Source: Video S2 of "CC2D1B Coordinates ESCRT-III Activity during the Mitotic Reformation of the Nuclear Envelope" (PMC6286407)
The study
The authors examine the protein CC2D1B in dividing human cells and ask whether it has a part in the rebuilding of the nuclear envelope after mitosis. CC2D1B belongs to a protein family known to bind CHMP4 proteins of the membrane-remodelling ESCRT-III machinery. CHMP7 is an ESCRT-associated adapter already known from earlier work to act at the reforming envelope.

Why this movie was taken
To follow CC2D1B in living cells, with and without CHMP7. The cells are HCT116 (human) with the CC2D1B gene deleted by CRISPR/Cas9 and stably expressing GFP-CC2D1B. The single grey channel is GFP-CC2D1B; there is no DNA, membrane or microtubule marker. Two clips of different cells play one after the other: control siRNA (label siCtrl), then CHMP7 siRNA (label siCHMP7, from about 6 s of playback). Spinning disk confocal, one image every 15 s. No clock or scale bar is seen in the two frames checked.

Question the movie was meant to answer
Where is GFP-CC2D1B in dividing cells, does its distribution change over time, and does CHMP7 siRNA make any difference?

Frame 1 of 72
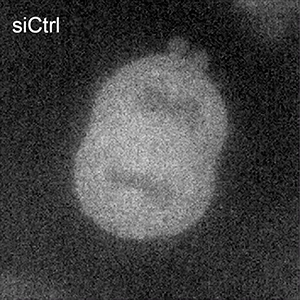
This human HCT116 cell is in anaphase: it has pulled its sister chromosomes into two sets but has not yet split in two. With no DNA marker, the chromosomes are inferred from two roughly parallel dim bands, one in each half of the cell, where densely packed chromatin probably excludes GFP-CC2D1B. The cell is elongated with only a slight waist, so furrowing has at most begun, and small blebs at one pole fit the cortical contractility common at this stage.

GFP-CC2D1B, the only CC2D1B these knockout cells make, is spread through the cytoplasm, with no clear rim or spots on either chromatin mass above the noise.

In human cells generally, ER-derived membrane wraps each chromosome set during late anaphase, leaving holes where spindle microtubules pass through. CHMP7 recruits ESCRT-III polymers there, and with the ATPase VPS4 and the microtubule-severing enzyme spastin they clear the microtubules and seal the holes. CC2D1B's relatives bind CHMP4, the main ESCRT-III filament subunit, so it could regulate when or where polymers form.

The experiment asks whether CC2D1B itself gathers at the chromatin during this brief window, and whether it needs CHMP7 to do so. This control cell supplies the starting point: a diffuse pool before any visible recruitment.

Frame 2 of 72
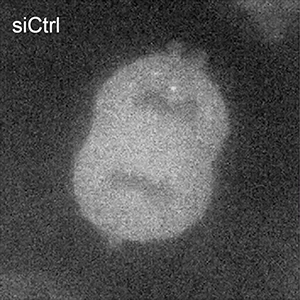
The cell has begun cytokinesis: within what should be one 15-second step, the waist between the two chromosome sets has deepened on both sides. In animal cells generally, the anaphase spindle activates RhoA at the equator, and an actin-myosin ring pulls the membrane inward there. A small bleb now also bulges from the opposite pole, as expected if contraction raises internal pressure and the polar cortex gives way locally.

GFP-CC2D1B remains mostly diffuse and excluded from both chromatin bands, with no rim or row of spots along either one. A single bright point has appeared just poleward of one chromosome set, roughly where a spindle pole would lie. It could be a centrosome, a vesicle carrying GFP-CC2D1B or a small aggregate coming into focus; without a marker, and with only one frame, it cannot be read as recruitment to the envelope. Furrowing has therefore started before any clear gathering of CC2D1B on the chromatin.

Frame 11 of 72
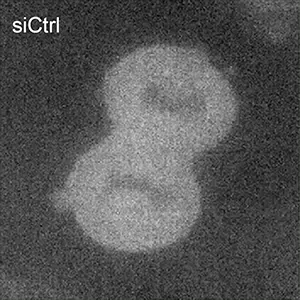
The actomyosin ring keeps constricting: over about two minutes, if each frame is one 15-second step, the furrow narrows the waist to roughly two-thirds of its earlier width and the future daughters round up. They still share a broad cytoplasmic bridge. The chromosome sets move little further apart, so most of their separation was probably done before this interval. Early polar blebs retract and others form later, including one on the flank of one daughter, as expected if the cortex gives way locally and is rebuilt with actin.

GFP-CC2D1B still fills the cytoplasm and stays out of both chromatin masses, without a persistent rim or foci. The bright point beside one set was gone by the next image, which makes a stable centrosomal pool less likely and favours a mobile vesicle or aggregate, though it may simply have left focus. Deep furrowing therefore precedes any detectable recruitment here; a small pool at the chromatin could be hidden by the bright cytoplasm and noise.

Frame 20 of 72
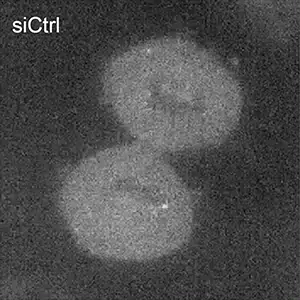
GFP-CC2D1B now gathers next to chromatin, the first recruitment-like change in this control cell. About a minute and a quarter into this interval, if each frame is 15 s, bright foci appear abruptly at both ends of one daughter's chromosome set. Those at one end fade from view after 30–45 s, while a brighter focus at the other end persists to the current frame. The sister shows only fainter specks around its chromatin.

The position and timing suit CC2D1B joining ESCRT-III assemblies on the reforming envelope, probably at remaining holes. Without membrane or CHMP markers, nearby vesicles remain possible. The foci could turn over or leave the focal plane.

Meanwhile the actomyosin ring narrows the waist to less than half its width at the start of the interval; the first foci form when it is a little under half its width at the start of the clip, so they come late in furrowing in this cell. Most GFP-CC2D1B stays cytosolic; its overall dimming is probably bleaching, since so few foci could hardly drain the pool.

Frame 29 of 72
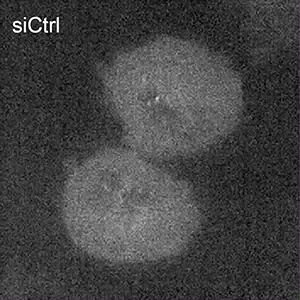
GFP-CC2D1B recruitment spreads to the second daughter and continues in both, as a succession of short-lived sites along the chromatin. Within one image step of the last note, bright foci appear at one end of the sister's chromosome set, about 75 s after the first daughter began, while the first daughter's focus becomes a small cluster. That cluster fades within about 30 s if each frame is 15 s, but new foci then arise in the same daughter away from that end, along and between its chromatin lobes, and one near the middle is bright shortly before the current frame. In the sister, foci leave the first end and reappear at the opposite end, where one is still bright now.

Matching sites in both daughters, hugging the chromatin, strengthen the envelope reading over unrelated vesicles. The turnover fits ESCRT-III assemblies forming at separate holes and being dismantled, in other work by VPS4, but focus drift could also make sites come and go. A broader, hazy brightening poleward of the first daughter's chromatin is different: it lacks sharp foci and probably marks vesicles or organelle-poor cytoplasm around the spindle pole.

Most GFP-CC2D1B stays cytosolic. The actomyosin ring meanwhile squeezes the cytoplasmic bridge down to a narrow neck, so recruitment is widest as furrowing nears completion.

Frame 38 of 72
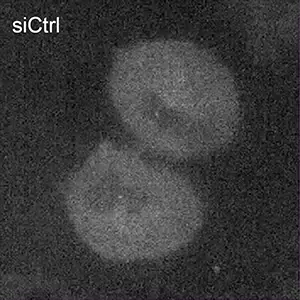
GFP-CC2D1B recruitment is now winding down, first in the sister and more slowly in the daughter that lit up first. The sister's bright focus fades from view within about 30 s if each frame is 15 s. Meanwhile the first daughter adds a new site: its brightest focus of the interval, over twice the local cytosolic level, appears within one image step, and by the next two images it is one of about three foci lined up across the chromatin. These dim over the following minute or so, leaving one small focus between the chromatin lobes that stays in place to the current frame; the sister keeps one faint speck.

These foci sit within or between the dim chromatin lobes, not only at their ends. They could mark holes where spindle microtubules cross the chromatin, or envelope seen face-on. The mix of sites lasting one or two images and a site held for a minute or more fits ESCRT-III assemblies that finish at different times, though focus drift remains possible.

The chromatin regions become broader and better defined, probably as the nuclei expand, and still exclude GFP-CC2D1B. Since exclusion preceded the foci, it does not prove sealing. Hazy brighter cytoplasm now lies poleward of the chromatin in both daughters. The furrow separates the daughters; any thin midbody bridge is unresolved.

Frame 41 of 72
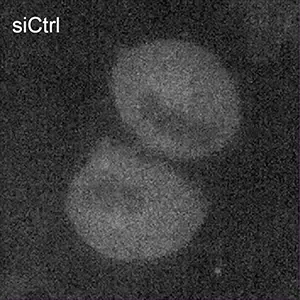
GFP-CC2D1B recruitment now drops close to background in both daughters. The first daughter's last small focus, between its chromatin lobes, weakens over two images and is lost in noise by the end of this 45-second interval; the sister's is reduced to noise-sized specks within one image step, and no bright replacement appears along the chromatin. If each frame is 15 s, visible recruitment lasted roughly five and a half to six minutes, starting late in furrowing and ending once the daughters looked separate. That brevity fits ESCRT-III assemblies being dismantled once their holes are closed, but a single focal plane and bleaching argue against calling it finished for certain. A speck away from the chromatin, at the tip of one daughter that points toward the division site, is clear in one image and only hazy in the next; it could be a vesicle or material near the midbody, and is not evidence of envelope recruitment.

The nuclei remain dark and barely change. GFP-CC2D1B, at roughly 120 kDa, should be too large to diffuse freely through nuclear pores, so exclusion is expected from a closed envelope, though this movie cannot test closure. This brief period of foci is the control pattern for comparison with CHMP7 depletion.

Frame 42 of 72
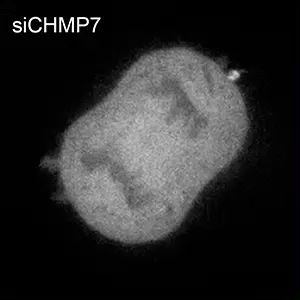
The movie now moves to a different cell, treated with CHMP7 siRNA, so nothing here continues from the control daughters. This cell is in anaphase: it has separated its chromosomes into two bands that exclude GFP-CC2D1B, and short extensions from one band point toward the equator, probably trailing chromosome arms. The waist is shallow, so the stage roughly matches the control's start.

GFP-CC2D1B is again diffuse, with no rim or foci on either chromatin mass. It looks slightly stronger between the sets, perhaps because the spindle midzone holds fewer organelles. The bright spot at one pole lies at the cell edge beside small protrusions, not at chromatin.

The absence of foci says nothing yet about CHMP7, because the control also lacked them at this stage. If CC2D1B needs CHMP7, the later burst should fail or weaken; if it arrives independently, foci should still form. The higher brightness is no measure of CC2D1B level, since this is an unbleached cell, possibly displayed differently, and knockdown efficiency cannot be seen here.

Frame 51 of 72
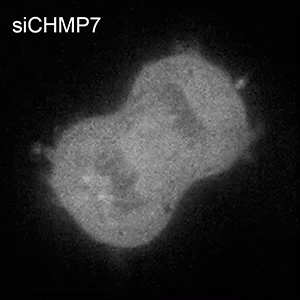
The CHMP7-siRNA cell is advancing through cytokinesis, with no clear GFP-CC2D1B recruitment to chromatin yet. The actomyosin ring narrows the waist to roughly four-fifths of its earlier width in just over two minutes, if each frame is 15 s, somewhat more slowly than in the control. The chromosome sets do not separate further, and the bent, ragged bands become straighter and more compact as their trailing arms are gathered in, as expected in late anaphase.

GFP-CC2D1B stays mostly cytosolic and excluded from chromatin. Hazy patches build up poleward of one chromosome set, where the spindle pole probably lies, and by now there are two, one close to the chromatin. They could be vesicles or membrane near the centrosome, or early recruitment, but they are broader and weaker than the control's foci, and the control developed a similar poleward haze later on. Two sharp specks elsewhere in the cytoplasm each last a single image.

Since control foci appeared only with a narrower waist, their absence here is not yet evidence of CHMP7 dependence.

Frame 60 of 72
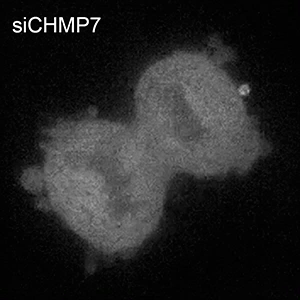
The CHMP7-siRNA cell is approaching the stage at which the control began recruiting GFP-CC2D1B, and no comparable foci appear at its chromatin. If each frame is 15 s, it is now about four and a half minutes past the start of its clip, whereas control foci appeared after just under four. Furrowing is slower here, however: the actomyosin ring narrows the waist to roughly 70% of its width at the last note, still wider than the control's when its foci began. Blebs multiply at both poles, so cytokinesis clearly proceeds.

GFP-CC2D1B stays cytosolic and excluded from both chromatin masses; specks near the chromatin are little larger than noise. The hazy patches poleward of one set spread into a broad, slightly brighter zone, which weakens the early-recruitment reading and favours ordinary cytoplasmic unevenness around the spindle pole, as in the control daughters. The round bright body outside the other pole is probably membrane debris or a detached bleb.

Against this control cell the absence is not yet decisive. Furrow width is an imperfect clock, though: in two other GFP-CC2D1B cells filmed in the same study, foci lined the chromatin while the waist was still about 85% of its starting width. Set against those, the empty chromatin here begins to support CHMP7-dependent recruitment, but foci could still arise late or out of focus.

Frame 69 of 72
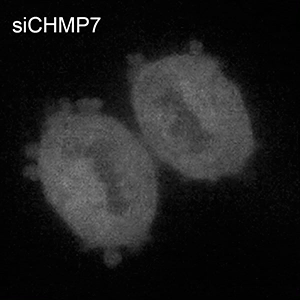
The CHMP7-siRNA cell has now nearly finished furrowing, and GFP-CC2D1B has still not gathered into control-like foci. The actomyosin ring narrows the cytoplasmic bridge until the daughters look like two ovals pressed together; any midbody link is unresolved. This cell passed the waist width at which control foci began only within the last minute or so, and is now about as narrow as the control when it already held bright foci beside one chromosome set. A simple lag therefore becomes less likely, but the matched period is short.

GFP-CC2D1B stays cytosolic. A few faint specks come and go outside the chromatin, each rising no more than about a quarter of the cytosolic level above its surroundings, whereas the control's foci rose by half to more than the whole of it. The diffuse pool persists, so the protein is still present but is not concentrating. The simplest reading is that CHMP7 helps bring CC2D1B to the reforming envelope, directly or through ESCRT-III polymers; in HeLa cells, CHMP7 is needed for CHMP2A to gather there and recruits CHMP4B (PMC5069351). One cell in one focal plane cannot settle this.

The chromatin regions stay dark, with slightly stronger contrast, but exclusion does not show that the envelope has sealed. Furrowing and blebbing continue, so the cell has not generally stalled in mitotic exit.

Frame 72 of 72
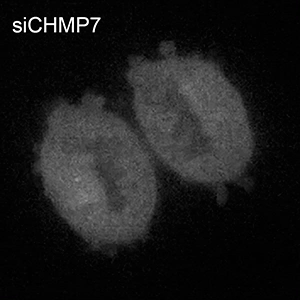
The CHMP7-siRNA cell ends its clip without the control's GFP-CC2D1B foci. One small speck sharpens over the last 15–30 s in one daughter, but it lies within the brighter poleward zone, clear of the chromatin edge. A vesicle or material near the centrosome is more likely than envelope recruitment, although its fate is unseen.

GFP-CC2D1B otherwise stays cytosolic and excluded from both chromatin regions. The daughters barely change shape; one withdraws its polar and flank blebs while the other pushes out new ones beside the division site, so the cortex still contracts and repairs itself.

Taken together, the clips suggest that CC2D1B normally joins the reforming envelope for a few minutes during furrowing, and that CHMP7 promotes this. This clip covers about 7.5 minutes, but furrowing was slower here, so only about its last two minutes match the furrow widths at which this control held foci, and delayed recruitment remains possible. With one cell per condition and no envelope marker, the movie shows neither whether CC2D1B binds CHMP7 directly nor whether sealing fails.

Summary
As human cells leave mitosis, ER-derived membrane wraps each chromosome set. In other work, CHMP7 recruits ESCRT-III there, helping to clear spindle microtubules and seal holes (PMC5069351, PMC8324300). Here, two dividing cells are followed by GFP-CC2D1B alone; times assume 15 s per frame.

The control cell begins in anaphase with CC2D1B diffuse and excluded from chromatin. Its furrow deepens from the start, and CC2D1B first gathers in foci beside one daughter's chromatin at about 3.75 min, when the waist is a little under half its starting width. The sister follows about 75 s later. Successive foci then come and go along the chromatin in both daughters, each lasting from one image to a minute or two. They are lost by about 9.5–10 min, once the daughters look separate, as expected if ESCRT-III assemblies form and are dismantled. Most CC2D1B stays cytosolic.

The CHMP7-siRNA cell also starts in anaphase but furrows more slowly. It nearly completes furrowing within 7.5 min, and its CC2D1B never forms comparable foci at chromatin.

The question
The movie answers partly. In the control, GFP-CC2D1B is mainly cytosolic (frame 1), joins the chromatin edge as brief foci (onset frame 16; clear in frames 17–34), and returns to background (frames 39–41). Its distribution therefore clearly changes over time.

After CHMP7 siRNA, the diffuse pool remains but no control-like foci form. Control foci rise by half to more than the whole cytosolic level above their surroundings; specks near the chromatin here reach at most about a quarter. Judged by furrow width, only frames 64–72, about two minutes, match the stage at which this control held foci. However, two other GFP-CC2D1B cells filmed in the same study show foci with the waist still about 85% of its starting width, a stage the CHMP7-siRNA cell passes by about frame 50. Together this suggests CHMP7 promotes recruitment. Limits are one cell per condition, one focal plane, unseen knockdown efficiency, possibly different expression or display, and no envelope marker. Delayed recruitment remains possible. Direct binding and envelope sealing are untested.

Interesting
1. The control daughters start recruiting CC2D1B out of step, about 75 s apart, although they share cytoplasm, and sites within one daughter also differ: most last one to three images, while one between the chromatin lobes holds its place for well over a minute. Holes may close independently, perhaps as their microtubules clear. The order of onset is clear, but focus drift could mimic the differences between sites. Fast 3D imaging with tubulin and chromatin markers in many cells would test this.

2. Early foci sit at the ends of the chromatin (frames 16–22), while later ones also lie along and across it (from about frame 24, clearest at frames 31–32). ESCRT-III may act first at the rim and later at microtubule-rich holes, or the envelope may have turned toward the viewer. Confidence is low to moderate. Labelled CHMP4B and envelope, followed by correlative electron microscopy, could distinguish these.

3. Hazy CC2D1B brightening develops poleward of the chromatin in both clips: in both control daughters (frames 25–41) and in one CHMP7-siRNA daughter (from about frame 46), each reaching roughly 1.3–1.5 times the typical cytosolic level. It therefore does not need CHMP7 loss. It could be vesicles near the centrosome, or cytoplasm with fewer organelles, which would hold more of any soluble protein. Centrosome, ER and endosome markers with free GFP would test it.

